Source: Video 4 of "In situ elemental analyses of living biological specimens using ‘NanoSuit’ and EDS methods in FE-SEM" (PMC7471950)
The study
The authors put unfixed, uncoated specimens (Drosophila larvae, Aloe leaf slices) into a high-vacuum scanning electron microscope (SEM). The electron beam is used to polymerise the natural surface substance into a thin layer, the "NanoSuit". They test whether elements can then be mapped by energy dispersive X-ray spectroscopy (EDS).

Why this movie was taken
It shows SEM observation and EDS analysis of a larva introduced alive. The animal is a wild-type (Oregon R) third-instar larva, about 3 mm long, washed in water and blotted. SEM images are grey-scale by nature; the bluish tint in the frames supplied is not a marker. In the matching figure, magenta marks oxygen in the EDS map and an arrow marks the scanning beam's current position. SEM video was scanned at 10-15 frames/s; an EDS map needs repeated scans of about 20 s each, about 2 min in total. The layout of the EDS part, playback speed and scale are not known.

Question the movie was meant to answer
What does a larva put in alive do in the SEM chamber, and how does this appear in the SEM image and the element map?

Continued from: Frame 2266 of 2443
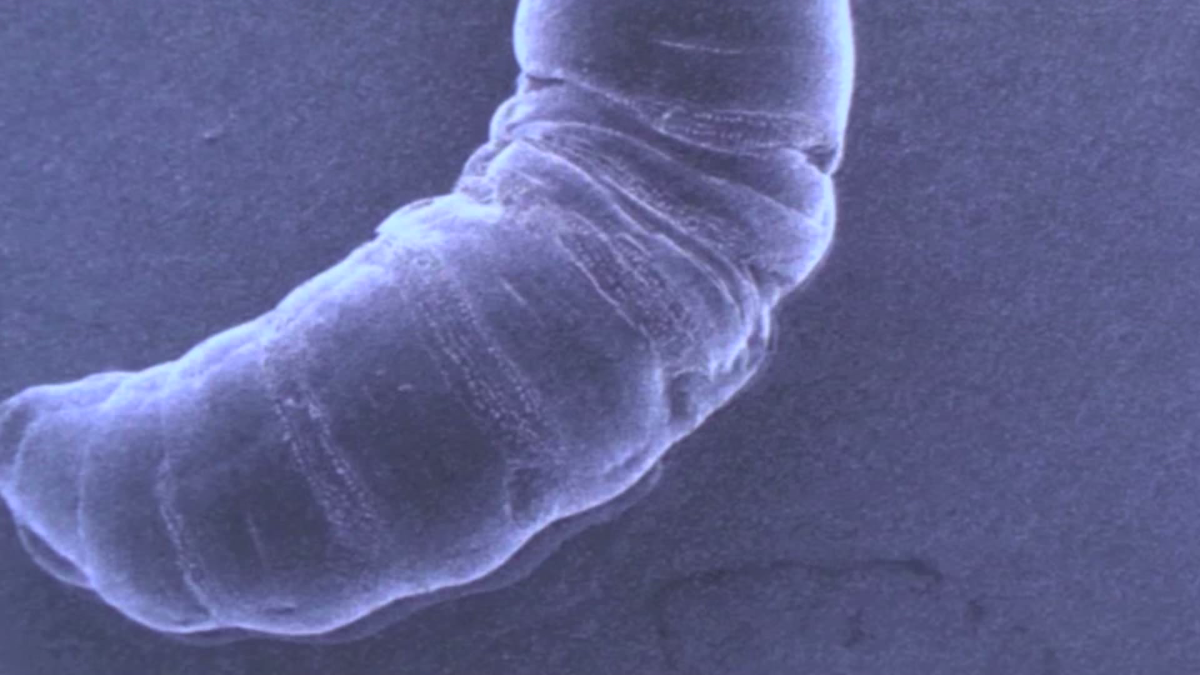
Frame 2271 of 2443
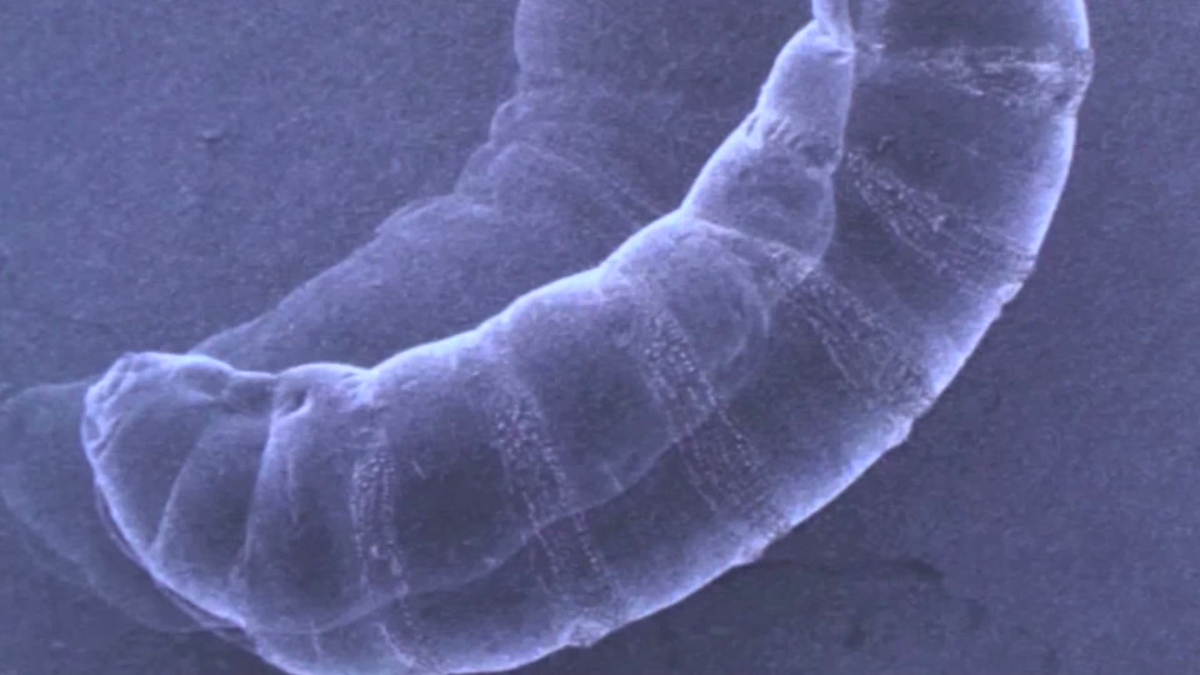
The larva is seen in a new posture as the SEM picture refreshes for the first time in this view: the tight folds at its bend are open and its trunk makes a smooth, wider curve, while the presumed head is drawn back and creased. Marks on the support stay put, so the body itself has moved. Relaxation of the shortened segments, with haemolymph re-extending them, probably opened the folds, while muscles near the head shortened. Because the replaced picture is of unknown age, the change may have taken anything from moments to much of the mapping period, and it cannot show whether bending, pivoting or crawling waves produced it.

The faint second body is the earlier posture still blended into the new picture, as happened with the doubled outlines in the first SEM clip, so the apparent transparency is not thinning of the tissue. The segments are taut and the reopened cuticle shows no tears, so film and cuticle have flexed together. The regularly spaced denticle belts strengthen the ventral reading.

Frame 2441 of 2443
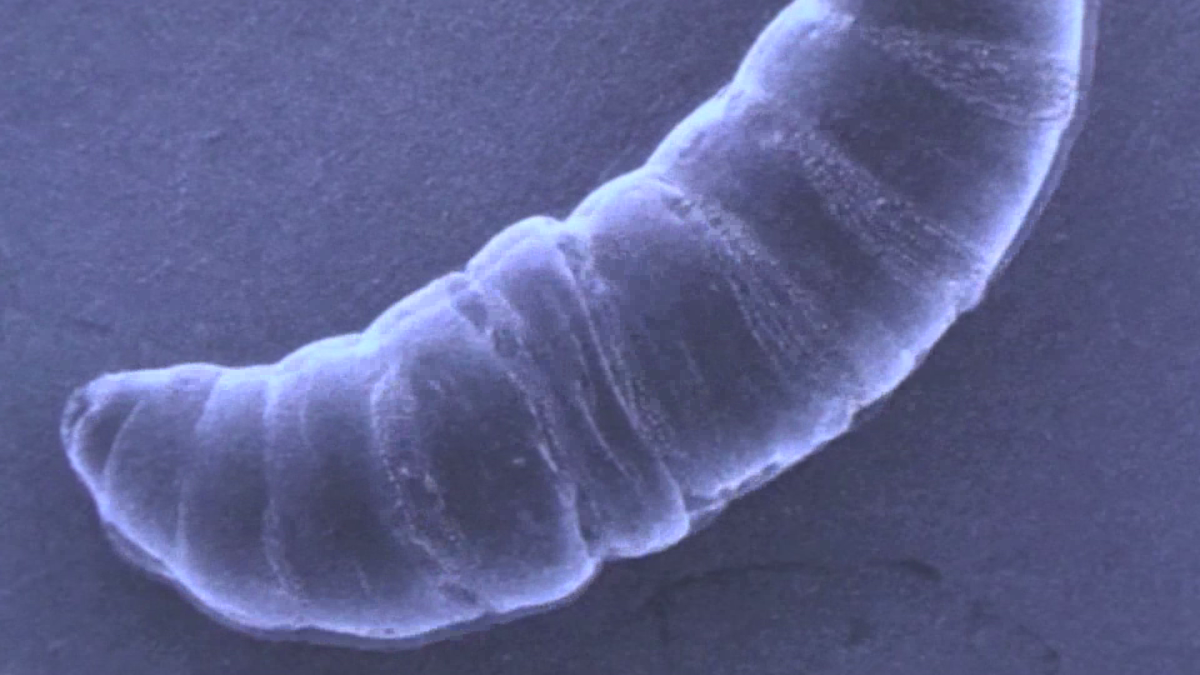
The larva is driving a peristaltic wave along its body. A bunch of tight folds travels from the rear trunk toward the presumed head, over about one segment in the first 95 frames and two more in the last 50, reaching mid-body by the end. Each segment shortens as the wave arrives, drawing its denticle belt into the creases, then smooths and lengthens behind it. Ahead, segments stay distended and largely in place while the support marks hold still. This fits motor circuits recruiting neighbouring segments in turn, with displaced haemolymph helping re-extend relaxed ones.

Direction matches forward crawling, opposite to the retreat of folds in the first clip. The tip has gained almost no ground; the wave has not reached it. If this clip runs at the mapping clip's pace, even the fast part takes about 0.75 s per segment, against about 0.09 s in freely crawling third-instar larvae (PMC9199175). Poor grip, stress from vacuum or a stiffening film could each slow it. The view now refreshes continually, so this movement is live. Small wrinkles linger on the outer flank behind the wave, but no tear or collapse is visible. If the sequence is chronological, coordinated locomotor activity survived mapping.

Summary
The larva is a pressurised tube: body-wall muscles work against haemolymph inside flexible cuticle, here under a beam-made film meant to limit water loss. In frames 1–196 a folded zone opens from its front edge and retreats toward the tail, the reverse of forward peristalsis. The reference image completed by frame 581 shows a taut larva with a curved anterior end.

Element mapping then recorded other postures. During the first pass (about frames 956–1061), oxygen and carbon traced an anterior body swung sideways, leaving the stored head unfilled through frame 1391. In the second pass (frames 1391–1831), they traced an oblique body, probably straighter, with its tail displaced by about 0.4 mm. The film then cuts between frames 1981 and 1986; dense signal along the same band suggests the body lay near there for most of the hidden scanning.

The SEM picture that returns is held and still until it refreshes at frame 2271 with a turgid larva in a new posture. A wave of folds then travels toward the presumed head, reaching mid-body by frame 2441. Each pass takes about 660 frames; at about 20 s per scan, the mapping clip runs near real time. The clips may not be in chronological order.

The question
The movie answers this partly, but well for movement. The living larva moves its folds in both directions along the body without visible collapse (rearward in frames 1–66, headward in frames 2296–2441). In SEM images, movement appears as travelling folds and changed posture, with blended outlines where pictures are averaged.

In the element map, oxygen and carbon stray from the stored outline: a sideways body at frame 996, a second limb on the opposite flank at frame 1526, and an oblique band at frame 1831. Signal also fades where the body has left, as the scan line passes. The map therefore combines postures from different times. It does not establish how fast the larva moved during mapping, whether it moved by muscle alone then, or how long it survived.

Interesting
1. The larva may be on its back. Rows resembling ventral denticle belts face the detector, so waves may gain little ground because those belts do not grip; this offers an alternative to a poor surface. The sideways swings might be failed righting attempts. I am moderately sure of the orientation, much less of the righting. Test: mount larvae either way up and compare progress and bending, in air and in vacuum.

2. Sodium, potassium and chlorine are not visibly raised on the body (frame 2021), giving no sign of a large haemolymph leak. However, silicon and these elements drop beside the body, on the side toward the stored head, probably because the raised body blocks X-rays from reaching the detector. A leak in that shadow could be missed. Confidence is moderate for the shadow, low for the absence of leakage. Test: rotate the specimen, and map a deliberately punctured larva.

3. The last wave is slow. At the mapping clip's pace its fastest part takes about 0.75 s per segment, against about 0.09 s in freely crawling third-instar larvae (PMC9199175). The film may stiffen the body wall, or vacuum stress may slow the motor circuits. Confidence is moderate, because the SEM clip's speed is assumed. Test: compare wave speed and fold recovery at increasing beam doses, then inspect the film in section.

